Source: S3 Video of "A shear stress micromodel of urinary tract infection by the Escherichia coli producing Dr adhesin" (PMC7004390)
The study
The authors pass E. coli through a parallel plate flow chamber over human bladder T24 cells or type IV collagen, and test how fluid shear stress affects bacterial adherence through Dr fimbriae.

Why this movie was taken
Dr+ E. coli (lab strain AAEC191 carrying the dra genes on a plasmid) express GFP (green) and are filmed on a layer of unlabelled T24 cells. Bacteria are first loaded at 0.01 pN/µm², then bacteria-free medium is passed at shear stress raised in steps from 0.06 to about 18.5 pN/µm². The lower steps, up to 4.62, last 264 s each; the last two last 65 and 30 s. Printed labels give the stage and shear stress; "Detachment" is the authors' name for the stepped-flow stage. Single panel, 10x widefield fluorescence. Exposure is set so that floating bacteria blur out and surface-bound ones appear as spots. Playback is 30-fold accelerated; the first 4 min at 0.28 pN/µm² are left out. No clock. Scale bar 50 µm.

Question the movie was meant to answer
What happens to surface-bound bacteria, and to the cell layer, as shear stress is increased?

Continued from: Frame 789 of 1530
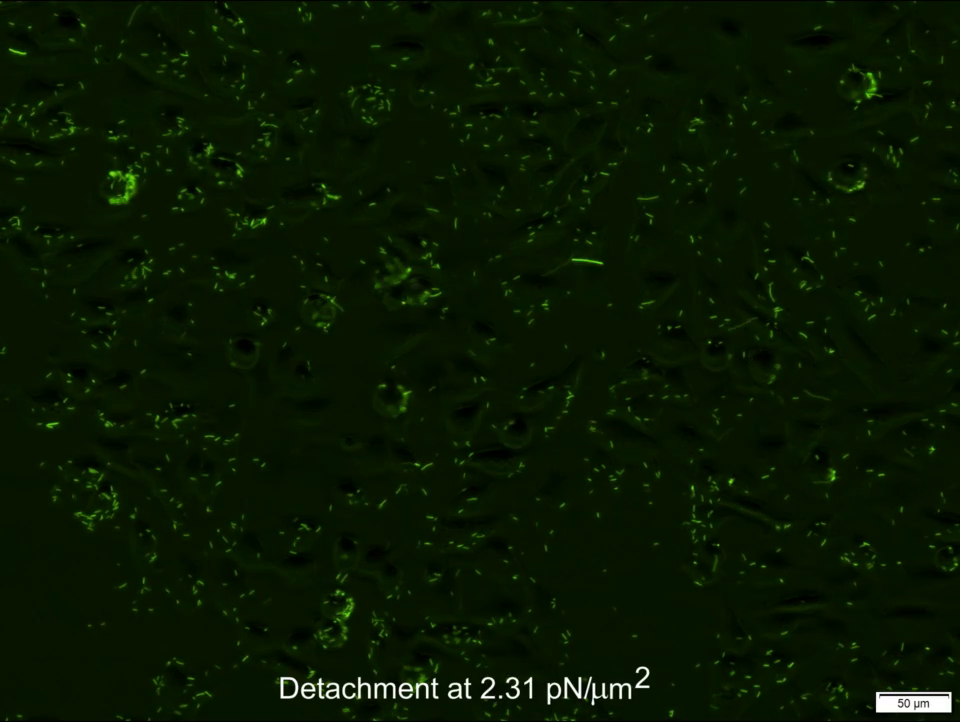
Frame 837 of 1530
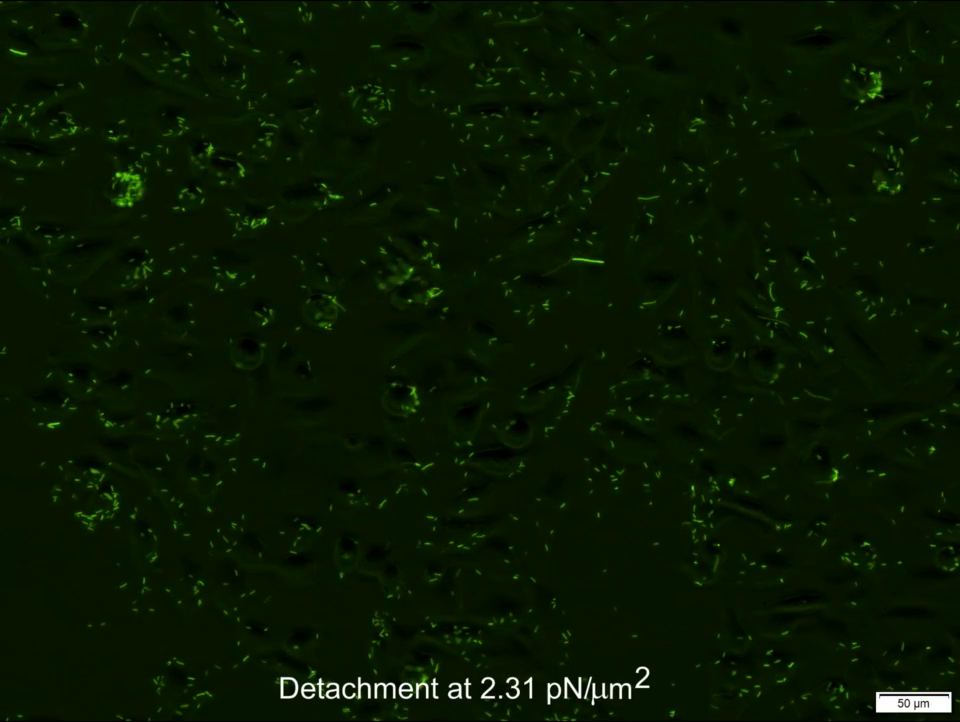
The T24 layer suffers its first clear failure: the stacked pair of rounded cells tears off with its bacterial coat, so the hosts' own anchorage breaks before the Dr-mediated bonds do. The pair shifts roughly 20 µm downstream, at a speed that about doubles along the way, and then vanishes within about 3 s. Such acceleration under steady load fits progressive peeling, in which each lost adhesion overloads the rest, rather than the fading viscoelastic creep seen at lower shear. The two cells move joined until they go, though the release itself is not resolved. Neighbouring rods on flat cells remain.

One of the two rounded cells farthest downstream also carries its bacteria about 25 µm along, without the slowing expected of simple stretch; it is probably rolling or peeling too. The heavily coated cell and the cell below the central cluster move only about 4–7 µm and still hold.

Flat cells keep most of their rods and filaments, so bacterial loss here is mainly loss of host cells, which could resemble shedding of infected urothelium.

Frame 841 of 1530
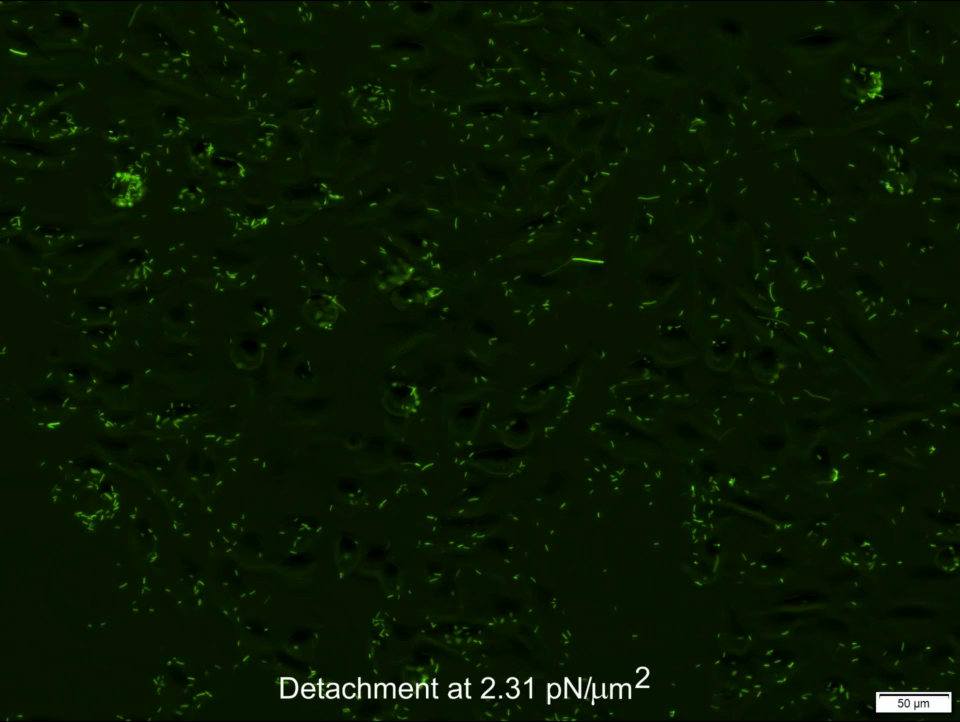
The mobile rounded T24 cell is probably rolling across its neighbours while losing and remaking weak contacts, rather than stretching from a fixed base. In about 4 s it advances roughly 5–8 µm downstream, a faster average than during its earlier 25 µm displacement. That speed-up under constant shear fits progressive peeling better than viscoelastic creep, though a brief lurch would look similar.

Its bacteria do not move as a rigid coat. The dense lower group spreads into separate clusters around the advancing cell, while several rods just beside it barely shift. The change fits a turning host that brings different parts of its surface into view; the lagging rods may be bound to flat cells beneath it or to trailing membrane. Pure sliding is therefore less likely.

The heavily coated cell and the other rounded cells still hold, and flat cells keep their rods and filaments. Failure thus remains local to poorly anchored hosts, with no general loss of Dr-mediated adherence.

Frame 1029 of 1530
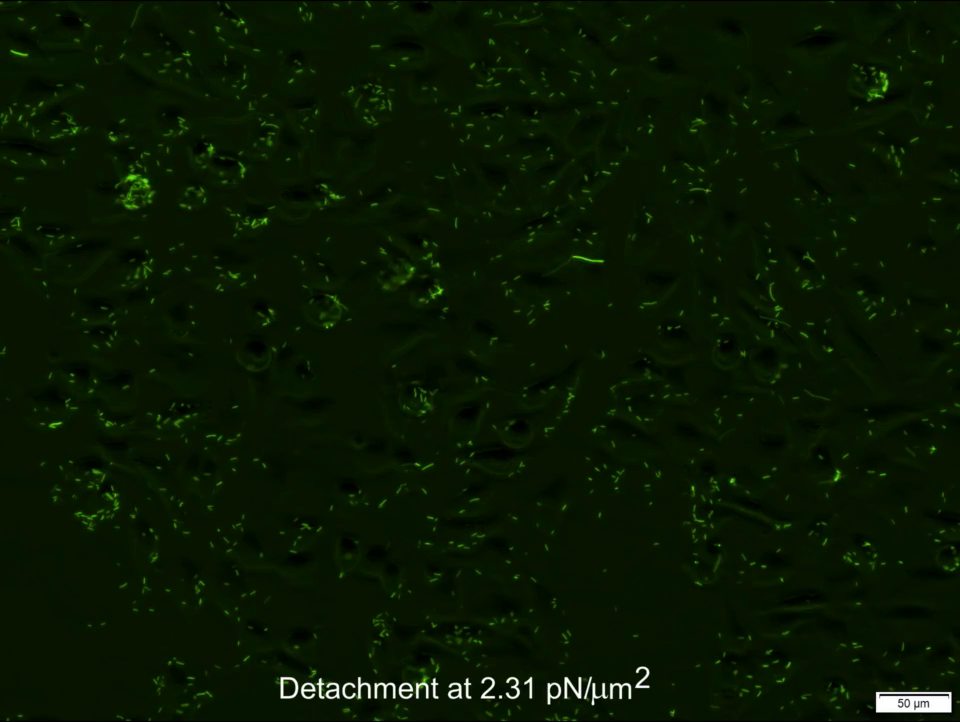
The layer sheds a second T24 cell at once: the rolling cell advances further and is gone within about 6 s, with most of its bacteria. Several rods remain along its former path, supporting the idea that they were bound to flat cells beneath it or to membrane it left behind.

Over the remaining roughly 180 s no other conspicuous host goes, but the survivors keep yielding: the heavily coated cell creeps about 6 µm downstream, the nearly bare one about 8 µm and the cell below the central cluster about 10 µm. On that last cell, the blurred lee-side crescent becomes a spread of sharp rods as its round outline fades, so it has probably turned or flattened. A small cell beside the coated one becomes rounder, perhaps retracting its edges as contacts fail.

On flat cells most rods stay, and the brightest filament bends slightly without letting go. The main exception is a thinner filament farther downstream, about 16 µm long, which slides some 36 µm downstream, mostly in the last minute, passing rods that do not move and hardly turning. It is not washed away, so it may trail on a long tether, perhaps drawn-out host membrane, or keep trading contacts along the surface. Dr-mediated adherence otherwise outlasts several minutes of load that removes poorly anchored hosts.

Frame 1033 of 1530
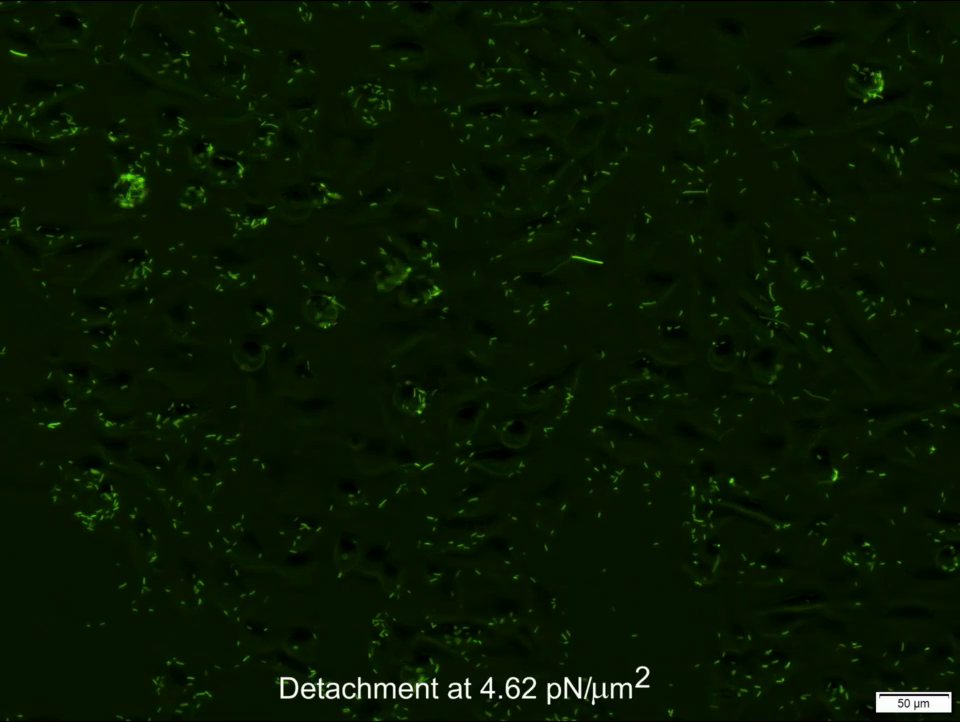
The surviving rounded T24 cells recoil once more as the label changes to 4.62 pN/µm², so even after several minutes at 2.31 their anchorage still stores elastic tension. The heavily coated cell and the nearly bare one shift about 3–4 µm upstream, while rods on adjacent flat cells stay put. Flow has probably paused at the changeover, so this moment shows unloading and does not yet test attachment at the doubled shear.

The cell below the central cluster also shifts back and regains a round outline around a darker centre. Its fading outline at 2.31 was therefore at least partly reversible tilting or deformation, and lasting flattening is less likely than I suggested. The small rounded neighbour of the coated cell hardly moves, perhaps because it is lower or more firmly held.

Bacterial coats travel with their hosts and I see no burst of loss. The brightest filament stays attached and straightens slightly, suggesting its bend was also partly elastic and flow-driven.

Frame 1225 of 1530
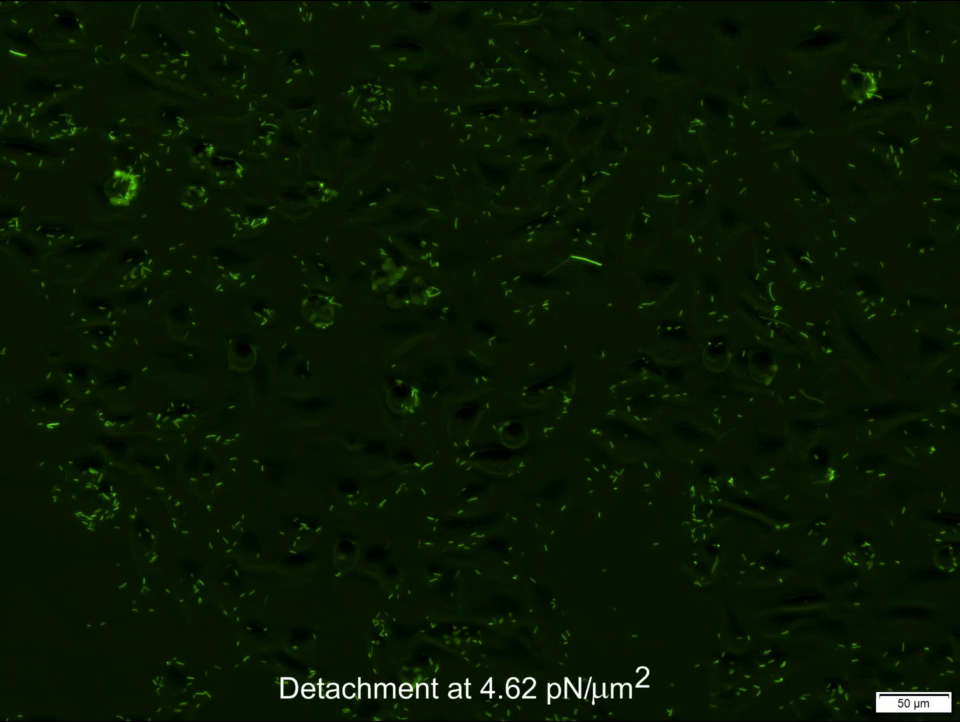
The T24 cells behave as if the load has fallen rather than doubled. After the recoil at the changeover they are never pushed forward again; instead every conspicuous rounded host relaxes upstream, quickly at first and then ever more slowly. The heavily coated cell goes back a further 4–6 µm, the nearly bare one about 8 µm, and the cell below the central cluster and the coated one far downstream about 5–6 µm. The flat layer drifts the same way by a fraction of a micrometre. This looks like creep recovery, with stretched adhesions and cortex shortening after unloading. The true shear here was therefore probably well below the printed 4.62 pN/µm²; active contraction by the hosts is less likely, because flat cells and separate hosts all turn back together at the changeover.

The thin filament that had slid downstream now moves about 19 µm back upstream, slowing as it goes and keeping its orientation. Return without flow pushing it supports an elastic tether to a host over loss and recapture. The brightest filament stays nearly straight. In the central cluster, bacteria regroup around lobed outlines as the hosts beneath them rise or turn.

Almost all rods keep their places and losses are very few, but this interval cannot be taken as a test of Dr-mediated adherence at 4.62.

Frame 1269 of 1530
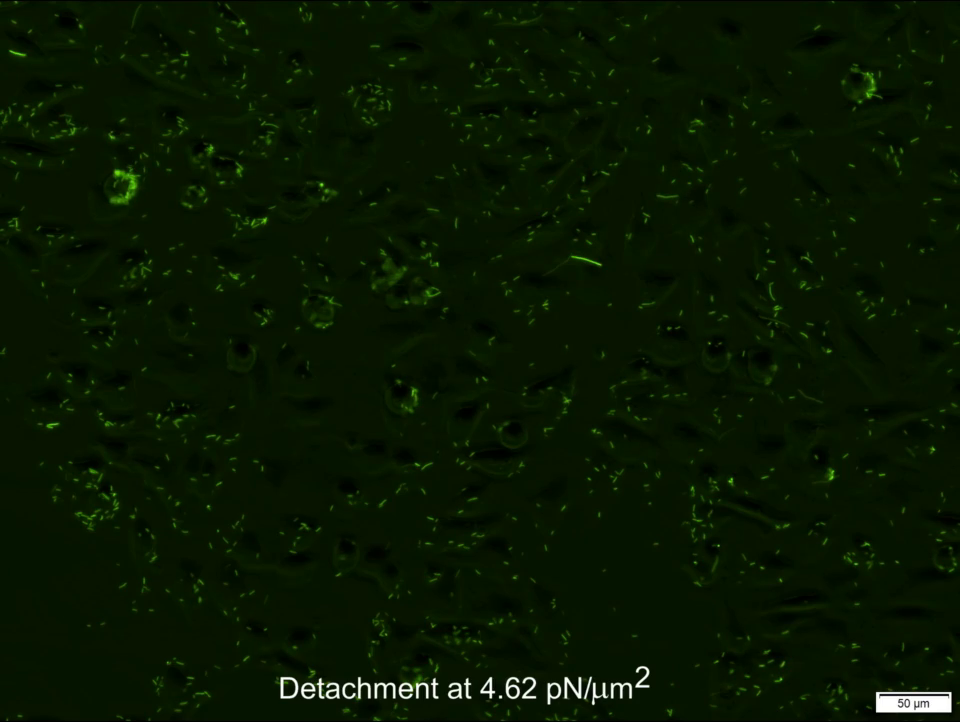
The relaxing T24 layer has come to rest. Over roughly 45 s late in this step, the heavily coated cell and the cell below the central cluster do not move, and the nearly bare one creeps back by less than 1 µm. The heavily coated cell now leans no farther than it did late at 1.15 pN/µm², and the nearly bare one no farther than at 0.58. Recovery that stops short of the loading positions suggests that the lean left over is lasting strain, from remodelling or limited peeling, or that some flow still holds the cells over. Even the central cluster keeps its lobed outlines, so its hosts have probably finished changing shape.

The survival of these hosts here therefore says little about their strength. The label reads 4.62, but cells this upright are unlikely to feel more than they did at 2.31, when the stacked pair tore off within a minute.

Rods and the brightest filament also hold their places and angles, with no clear loss. Drag at the nominal shear would be tens of piconewtons per rod, but the real load was probably smaller, so this stability does not show how many Dr-mediated bonds are needed to carry it.

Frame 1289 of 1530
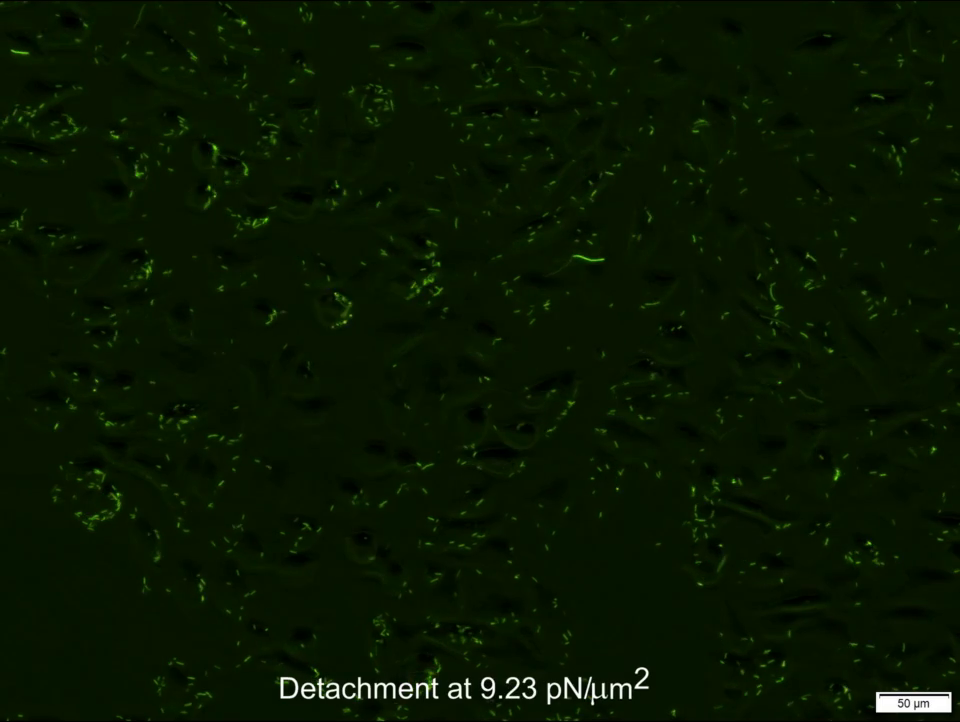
The poorly anchored part of the T24 layer now fails as a group, within three frames. As the label changes to 9.23 pN/µm² the rounded cells first slip only about 1–2 µm upstream, so little tension was left in them. Then full flow seems to arrive abruptly: the heavily coated cell, the nearly bare one, the cell below the central cluster and a coated cell far downstream all disappear. Their coats vanish with them, so host anchorage probably broke before most Dr-mediated bonds. Losing the nearly bare cell too shows that a heavy bacterial load is not required. Having relaxed beforehand, these hosts probably met a jump larger than a doubling.

Some hosts yield but hold: the coated cell's small neighbour and a cell just upstream of the central cluster shift about 9–12 µm, with bacteria toward the lee. The cluster loses its lobes, leaving sharp rods downstream, probably on remaining or flattened hosts.

The flat layer deforms as well, moving about 1 µm downstream on average and up to 3 µm in places, and rods beside a bare gap are swept into a line. Bound bacteria suffer their first burst of loss: about a tenth of those on flat regions go, including some in the gap and the thin filament that had slid and returned. Most rods stay, and the brightest filament buckles into a wave but remains bound.

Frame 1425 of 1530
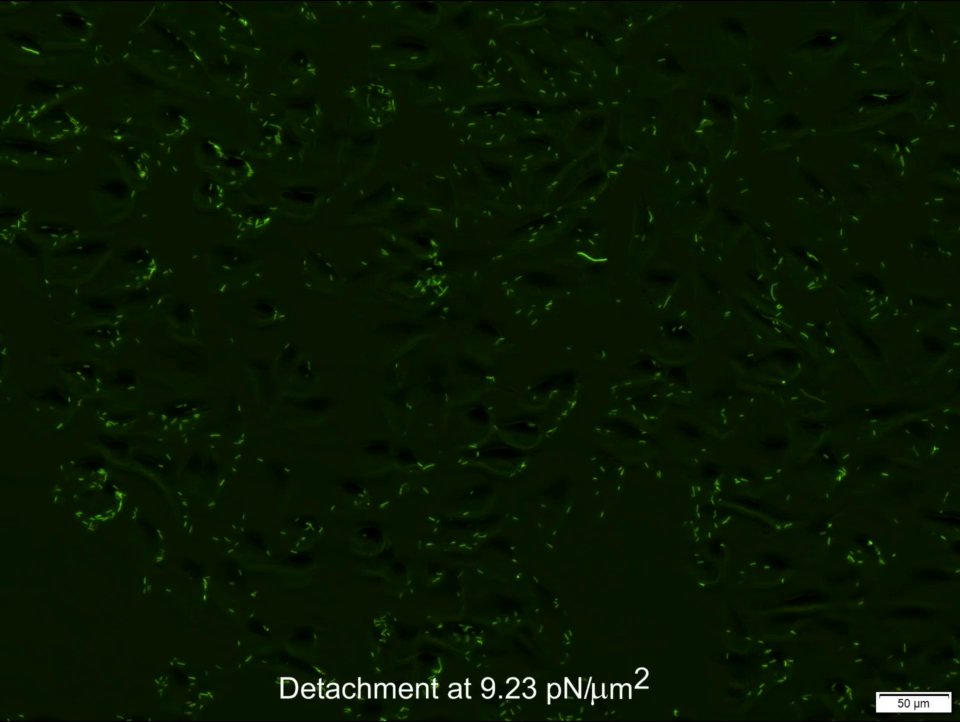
The T24 layer keeps shedding cells at 9.23 pN/µm², but as individual failures after the opening burst rather than a continuing collapse. The rounded cell just upstream of the central cluster, which I said had yielded but held, is lost early with its coat. A second bacterial patch nearby becomes more conspicuous and then disappears later under the same nominal shear, probably with a host that lifted and peeled away. This staggered loss suggests anchorage strength differs among cells, and that some contacts weaken progressively before release.

The other conspicuous coated hosts mostly remain, and the rods downstream in the central cluster shift by only a few micrometres. The flat layer as a whole creeps about another 1 µm downstream, and margins of several flat cells look clearer, perhaps because edges are lifting or retracting, though focus could contribute.

Most rods on flat cells persist, with only about one in twenty lost after the burst. The brightest filament stays bound and keeps its S-shaped bend, although a faint strand running from its upstream end is lost. Another filament far upstream tilts and creeps about 7 µm downstream, probably as some Dr-mediated contacts release and others hold or re-form, or as its host deforms.

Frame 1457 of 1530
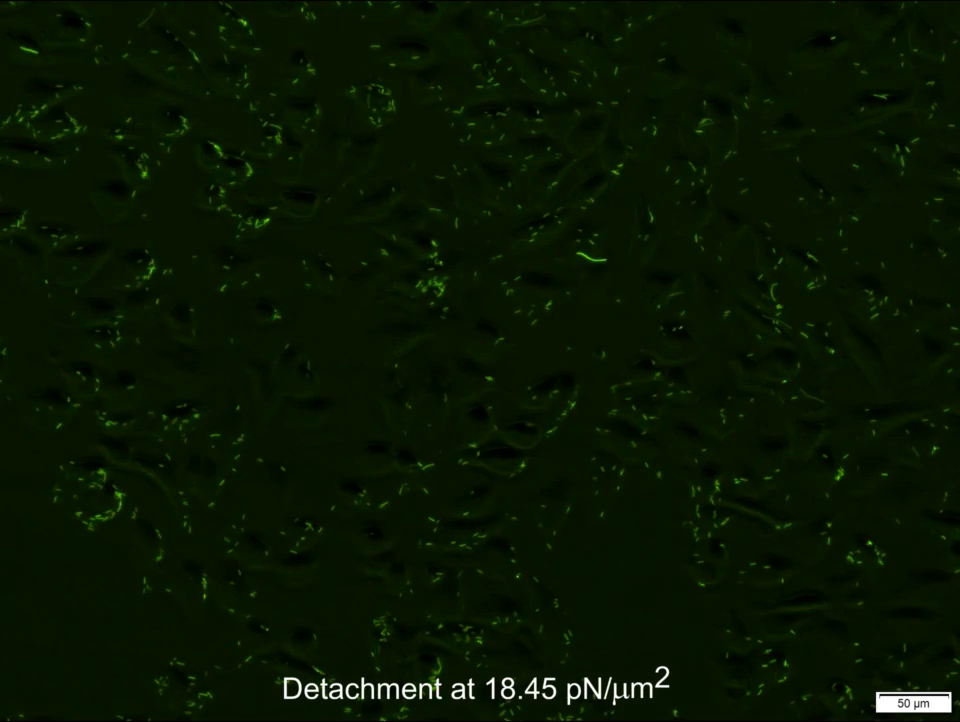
The surviving T24 cells recoil as the label changes to 18.45 pN/µm², then take up load again late in the interval, so even the hosts that survived 9.23 still store elastic tension. Several rounded cells and a coated one far downstream swing back roughly 5 µm and look rounder with darker centres. They stay that way for most of the interval, then lean and flatten again. Flow was probably low until near the end, so the doubled shear has acted only briefly.

One rounded, almost bare cell below the central cluster loses its ring-like outline as the load returns, leaving a faint dark patch. It probably tore off, though abrupt flattening could look similar. Another loss without a heavy coat would again point to host anchorage rather than bacterial load as the weak link.

Most rods on flat cells stay in place, and the brightest filament remains bound and bent, so Dr-mediated attachment shows no mass failure at the first exposure.

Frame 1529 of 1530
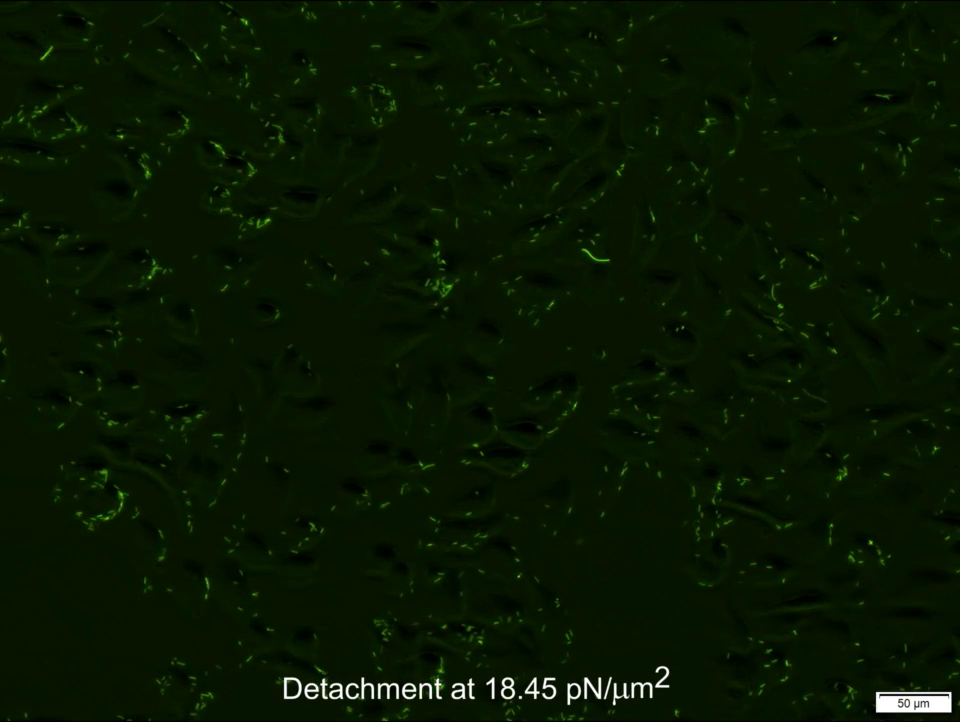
The Dr-mediated attachment outlasts the strongest flow, though it visibly yields at individual contacts. The filament far upstream, already tilting at 9.23, swings steadily through upright until its free end points downstream, while its other end stays nearly fixed. Contacts along its body probably peeled while those at one end held. The brightest filament shifts only about 3 µm and keeps its S-shaped bend.

The flat T24 cells continue to give, creeping nearly 1 µm downstream on average. Downstream of the large coated cell in the sparser part of the layer, the line of rods beside the bare gap, first formed at 9.23, draws tighter, and other rods nearby are strung into a second line. Host edges are probably retracting or folding beneath them. The central cluster shifts by roughly 3–8 µm and bunches across the flow. The large coated cell holds.

Most rods elsewhere remain, with only a few per cent lost after flow resumes. By my scaling, each bears perhaps 100–300 pN, so many bonds probably share it. This step is brief, however, and part of it passed at low flow, so long-term endurance at 18.45 remains untested.

